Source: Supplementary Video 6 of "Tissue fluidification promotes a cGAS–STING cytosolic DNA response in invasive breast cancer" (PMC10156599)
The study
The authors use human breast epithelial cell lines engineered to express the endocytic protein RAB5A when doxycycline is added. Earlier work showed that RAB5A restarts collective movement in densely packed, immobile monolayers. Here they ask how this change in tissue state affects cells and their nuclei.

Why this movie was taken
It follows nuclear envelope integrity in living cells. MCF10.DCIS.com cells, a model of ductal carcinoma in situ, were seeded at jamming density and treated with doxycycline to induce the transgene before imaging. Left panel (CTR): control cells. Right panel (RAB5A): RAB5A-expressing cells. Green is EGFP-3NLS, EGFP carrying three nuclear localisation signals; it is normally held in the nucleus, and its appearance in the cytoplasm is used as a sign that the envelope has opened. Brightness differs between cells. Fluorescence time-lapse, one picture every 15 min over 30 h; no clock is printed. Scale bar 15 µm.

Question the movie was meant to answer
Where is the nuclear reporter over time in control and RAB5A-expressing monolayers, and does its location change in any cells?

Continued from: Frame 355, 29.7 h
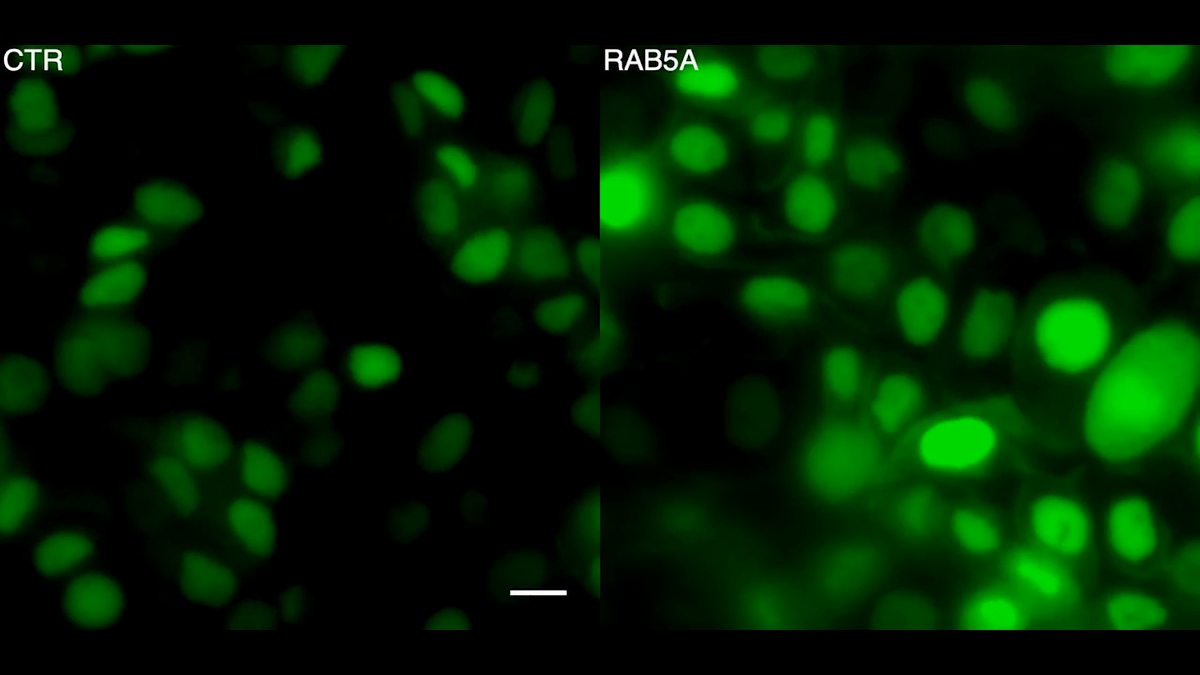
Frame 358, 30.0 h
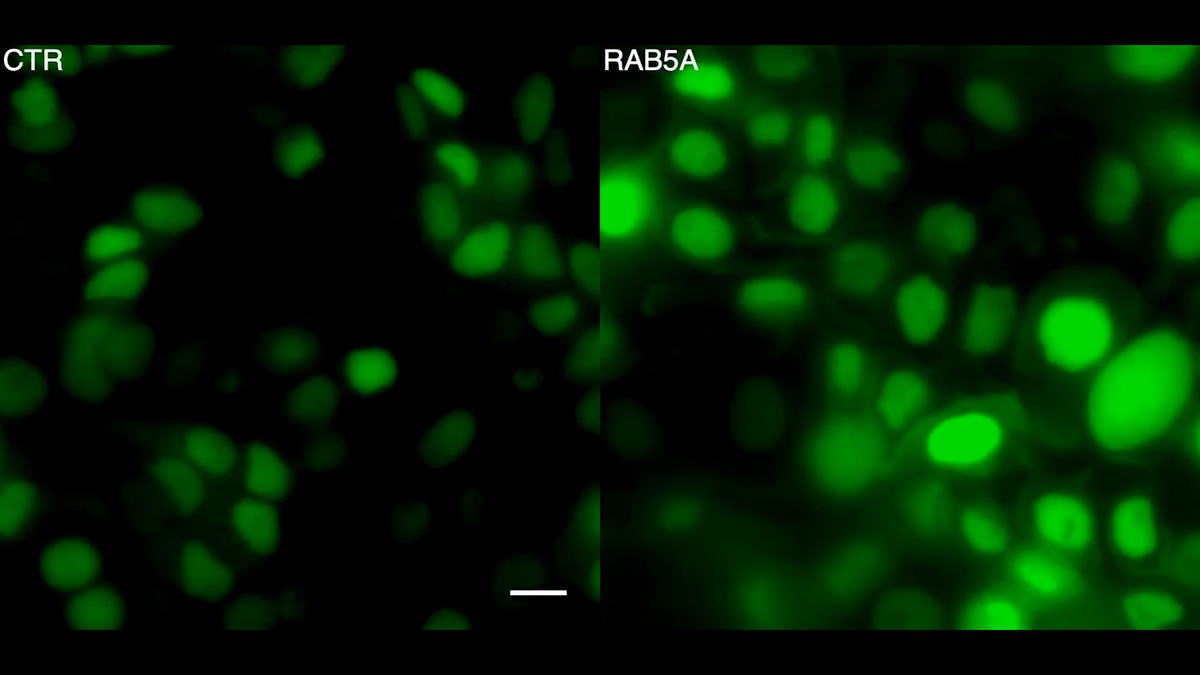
The very bright RAB5A cell that spilled its reporter by 29.7 h is now shortening, which makes mitotic rounding more likely than rupture. Its oval contracts from about 40 to 36 µm long in a single late step while staying about 24 µm wide, and its bright centre broadens. A cell tightening its cortex as EGFP mixes through an opened nucleus would do this. A ruptured cell could also retract, however, and the movie ends before daughters or refilling could decide.

The other RAB5A disc stays even and open, as expected in a cell still in mitosis. Neighbouring nuclei, including the creased one, shift only slightly and stay filled. In controls, one oval nucleus becomes rounder beside its neighbour without leaking.

Over the whole movie, both monolayers release EGFP, and where the outcome can be followed it mostly ends in two daughter nuclei. RAB5A nuclei bend and stream with their reporter largely confined, so this reporter shows no convincing interphase rupture there; the nearest candidate is the control nucleus that refilled without a sister after 13.6 h. Ruptures repaired in about 10 min, as in other cells (PMC13761373), could fall between pictures taken 15 min apart.

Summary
Importins concentrate EGFP-3NLS in the nucleus as long as the envelope is closed. Opening the envelope floods the cytoplasm with reporter, and closing lets import refill the nucleus. Control cells stayed jammed, their nuclei mostly turning or jostling at about 4 to 5 µm per hour without a common direction. RAB5A cells streamed from the first hour, typically 12 to 17 µm per hour and closely aligned until about 10 h, then slowed; alignment was lost by 14 to 16 h, and from about 18 h they moved no faster than controls. As neighbours pressed and sheared, their nuclei narrowed, folded and recovered while still filled, as in the nucleus that became a crescent at 5.0 h and an oblong by 5.4 h.

Both monolayers also released reporter. Most openings became even discs or ovals; where I could follow them, these usually parted into two territories after about 1 to 1.75 h, and a small nucleus refilled in each. Control openings were scattered from the first half hour onward. Clear RAB5A divisions began at 14.3 h, clustered until about 19.5 h, and continued at 22 to 29 h. One RAB5A spill, at 29.5 h, remained unresolved.

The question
The movie answers this partly. The reporter is mainly nuclear in both monolayers, and its location does change in some cells of each. Most changes that can be followed are mitoses: in RAB5A, cells opening at 14.3, 15.5, 16.8, 17.0, 17.8, 22.0, 23.8 and 27.5 h; in controls, at about 0.5, 7.5, 22.8, 25.0 and 27.5 h, and probably 8.8 and 16.0 h. I saw no convincing interphase rupture in RAB5A cells. The nearest candidate is a control nucleus that opened on one side at 12.0 h and from 13.6 h refilled alone, to about four-fifths of its earlier signal, when most measured daughters held a third to two-thirds of their parent's. A hidden sister or failed division could also explain it. Ruptures can be repaired in about 10 min (PMC13761373), so pictures every 15 min could miss them. Several control openings had no traceable daughters, bright RAB5A cells carry lasting cytoplasmic EGFP, and focus changes and one field per condition prevent comparing rupture rates.

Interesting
1. RAB5A nuclei bend and recover within about an hour without emptying. Visible bending suggests softness, yet indentation of RAB5A-expressing cells spreading as a monolayer found stiffer nuclei (PMC12442610), so they may bend because streaming loads them harder. Control nuclei also notched and recovered. The deformation is clear; the mechanism is a guess. Indenting nuclei and tracking 3D strain in the same monolayer, with lamin A/C staining, would test it.

2. No clear RAB5A division appeared in the first 14 h, then several clustered just as streaming lost its direction. Unjamming might release cells from density-dependent arrest, and division might then raise crowding and slow flow; or streaming might simply have carried dividing cells through the field. The timing is clear in this field, the causation unknown. FUCCI reporters across many fields, with division blocked or streaming inhibited, would separate these.

3. Strongly expressing RAB5A cells kept cytoplasmic EGFP beside filled nuclei from 0 h onward. Surplus expression is my preferred reading, but small persistent envelope leaks or weakened import would look similar. My confidence is low. Expression-matched control cells, photobleaching to measure import, and cGAS or BAF reporters at envelope breaks, imaged every minute, could distinguish them.

